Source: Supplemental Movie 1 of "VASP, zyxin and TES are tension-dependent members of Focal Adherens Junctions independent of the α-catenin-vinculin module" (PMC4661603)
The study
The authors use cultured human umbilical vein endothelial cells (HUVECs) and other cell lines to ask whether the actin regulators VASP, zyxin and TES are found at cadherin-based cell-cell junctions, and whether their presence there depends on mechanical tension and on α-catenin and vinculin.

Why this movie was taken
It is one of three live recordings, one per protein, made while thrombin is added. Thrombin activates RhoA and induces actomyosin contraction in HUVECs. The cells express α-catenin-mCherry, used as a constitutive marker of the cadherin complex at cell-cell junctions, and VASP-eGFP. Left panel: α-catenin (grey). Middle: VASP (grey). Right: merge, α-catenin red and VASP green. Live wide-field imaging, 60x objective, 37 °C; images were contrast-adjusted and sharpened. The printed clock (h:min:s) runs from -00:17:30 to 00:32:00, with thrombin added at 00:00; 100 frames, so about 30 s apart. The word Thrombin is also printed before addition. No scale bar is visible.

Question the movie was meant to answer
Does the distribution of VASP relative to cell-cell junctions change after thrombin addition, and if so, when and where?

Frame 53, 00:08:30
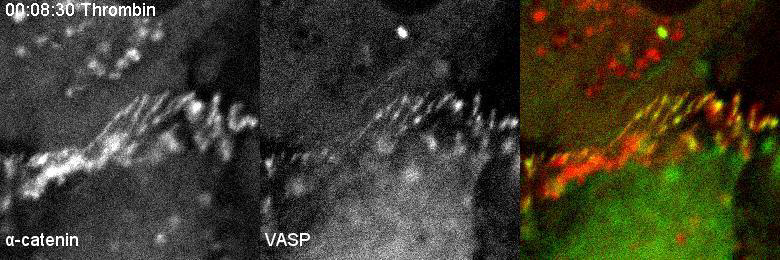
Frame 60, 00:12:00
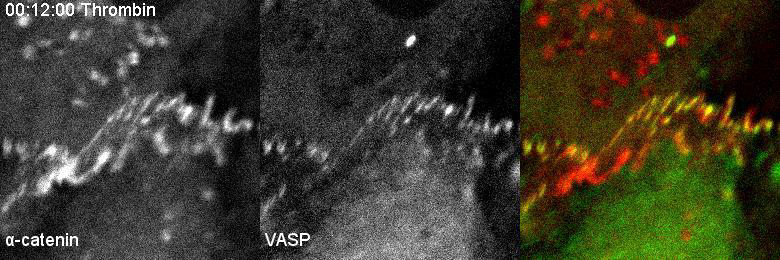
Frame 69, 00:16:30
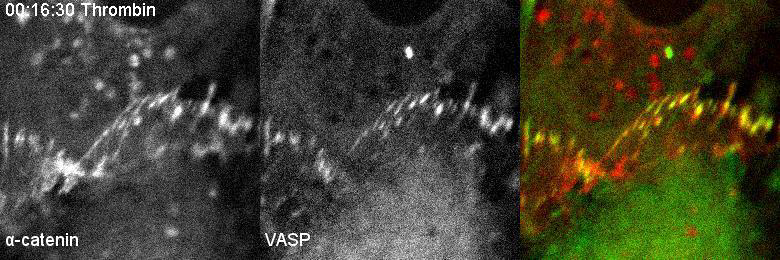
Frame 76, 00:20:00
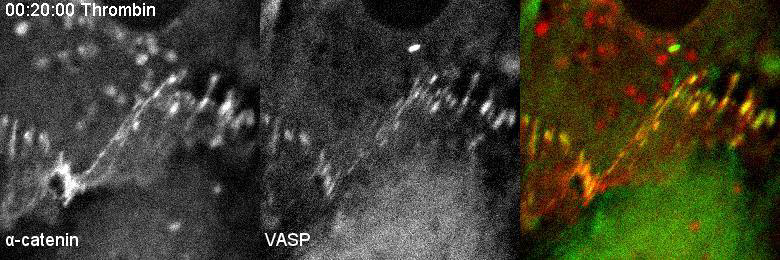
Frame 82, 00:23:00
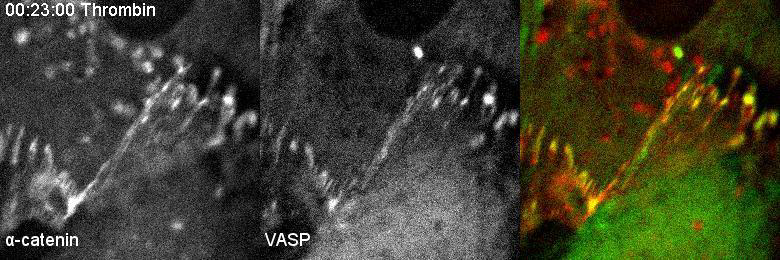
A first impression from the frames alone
One thrombin-treated junction remodels in two opposite geometries: the middle sector becomes a single taut strand along its axis while both flanks become combs of separate teeth. Seen: from about 07:30 the thin upper border beyond the plaque breaks into a row of VASP-bearing dots, and between about 12:00 and 27:30 it becomes parallel, lengthening α-catenin teeth. Over the same period the short oblique segments in the middle line up into one straight strand, flanked at its upper end by upright contacts. Known: contraction is usually linked to radially pulled, discontinuous junctions, while linear junctions are linked to low radial tension or junction-parallel actin. Inference: the same stimulus may load one sector across the contact and another along it, so that the strand is a tie between two comb-like anchor zones. VASP occurs in both geometries, so it may not be a marker of perpendicular pull only.

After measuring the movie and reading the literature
A rotating cell border turns teeth into strand
In one movie of one cell-cell contact after thrombin, the middle becomes a straight strand and its left neighbour a row of teeth, but the pieces in the middle never change direction while the border around them swings towards that direction, so 'two opposite geometries' overstates what is seen; forces were not measured.

The tests that would settle the mechanism, actin and myosin imaging, laser recoil and depth sections, cannot be run on these files. The one substitute, the direction of faint VASP fibres beside the strand, was no clearer than random boxes. Everything about force below is therefore inference, from one junction in one of three thrombin movies.

Thrombin makes endothelial cells contract. Their contacts are usually sorted into tooth-like focal adherens junctions, met head-on by actin, and smooth linear ones with actin alongside. The first reader saw one junction take both forms.

The shapes are real. In the middle, parallel alpha-catenin ridges spanning about 29 pixels converge to one line by 20 min. On the left, VASP dots become aligned teeth. The right-hand upright contacts were already there at thrombin addition, so only one flank newly becomes a comb.

'Opposite' overstates it. The middle pieces point at 47-55 degrees in 12 of 12 sampled frames, before and after the strand exists. Right contacts lie near 57-69 degrees and left teeth near 76-84. What moves is the border, whose chord swings from about 12 to about 40 degrees, with wide ranges, and stops about 10 degrees short of the strand. The economical reading is that the border rotates towards a nearly fixed direction, making teeth where it crosses that direction and a strand where it nearly follows it. Whether the direction is one contraction axis is untested; the left teeth are 20-30 degrees steeper, which counts against a single axis.

VASP sits on the strand, although the paper calls VASP relatively low on linear junctions. I first measured a late VASP loss there, but it depends on which cell is used as background, so I withdraw it. In the ROCK-inhibitor movie VASP ridges disappear from thinned junctions, as the paper plots in Fig 4. This fits tension on the strand without showing it. An overlap edge remains a serious rival, because a diffuse plaque lies beside the strand.

It does not repeat: 0 of 2 other thrombin movies show a converging strand. In the zyxin movie, border-parallel bars lie beside a comb but were straight from the start, and the comb pieces change direction. The TES movie shows teeth and separation.

The paper shows this junction at 10 min, before the strand. Mixed junction forms and alignment with stress fibres are known (PMC2845098). What remains new is the conversion of parallel focal junctions into one strand, seen once.

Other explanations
(a) Two distinct loads, across the contact in the flanks and along it in the middle, strand as a tie (first reader), about 20%. For: straight, VASP-bearing, between tooth zones. Against: element direction does not change as the strand forms and right teeth differ by only about 10-15 deg. Recoil untested; partly compatible with the best explanation.
(b) Edge or fold of a cell overlap, about 25%. For: diffuse alpha-catenin plaque between strand and VASP-bright lower cell edge; wide field, no z; VASP contrast depends strongly on the side used as background. Against: grows from separate VASP/alpha-catenin segments.
(c) Ordinary relaxed linear junction, about 5%. Against: VASP stays on it with upper-side background and is lost in the Y-27632 movie. The earlier support, a late VASP loss, failed the background check.
(d) Focus, drift or display artefact, <1%.

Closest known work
Nearest opened: PMC2845098 (passages): HUVEC junctions are linear in some areas and discontinuous, almost orthogonal to the border, in others, and the discontinuous ones align with stress-fibre ends. Left as new: conversion of parallel FAJs into one VASP-bearing border-parallel strand, in one junction. PMC4947187 (passages): same group, thrombin and alpha-catenin movies, FAJs defined as perpendicular fragments that move with cytoskeletal geometry; pacsin2, no strand found in the passages. PMC13137838 (passages): VE-cadherin linearisation with actomyosin relaxation under shear, the opposite mechanical setting. Search results only: PMC7326147, PMC5219012, PMC6125323, PMC11703098. A guessed id for the 2012 FAJ paper, PMC3308691, was not available, so an earlier description there cannot be excluded.

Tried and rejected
Withdrawn: selective late VASP loss from the strand, which failed one-sided background controls. Not supported: faint VASP fibres as evidence of the pull axis (coherence near null). Rejected: opposite loading directions as something visible. Not used: principal-axis border angle, circular once one strand dominates; phase correlation as stage drift, since it can follow the junction. First version of the a check script failed. Orientation method checked on a synthetic 40-degree line (40.4). Saturation, jumps and focus checked.

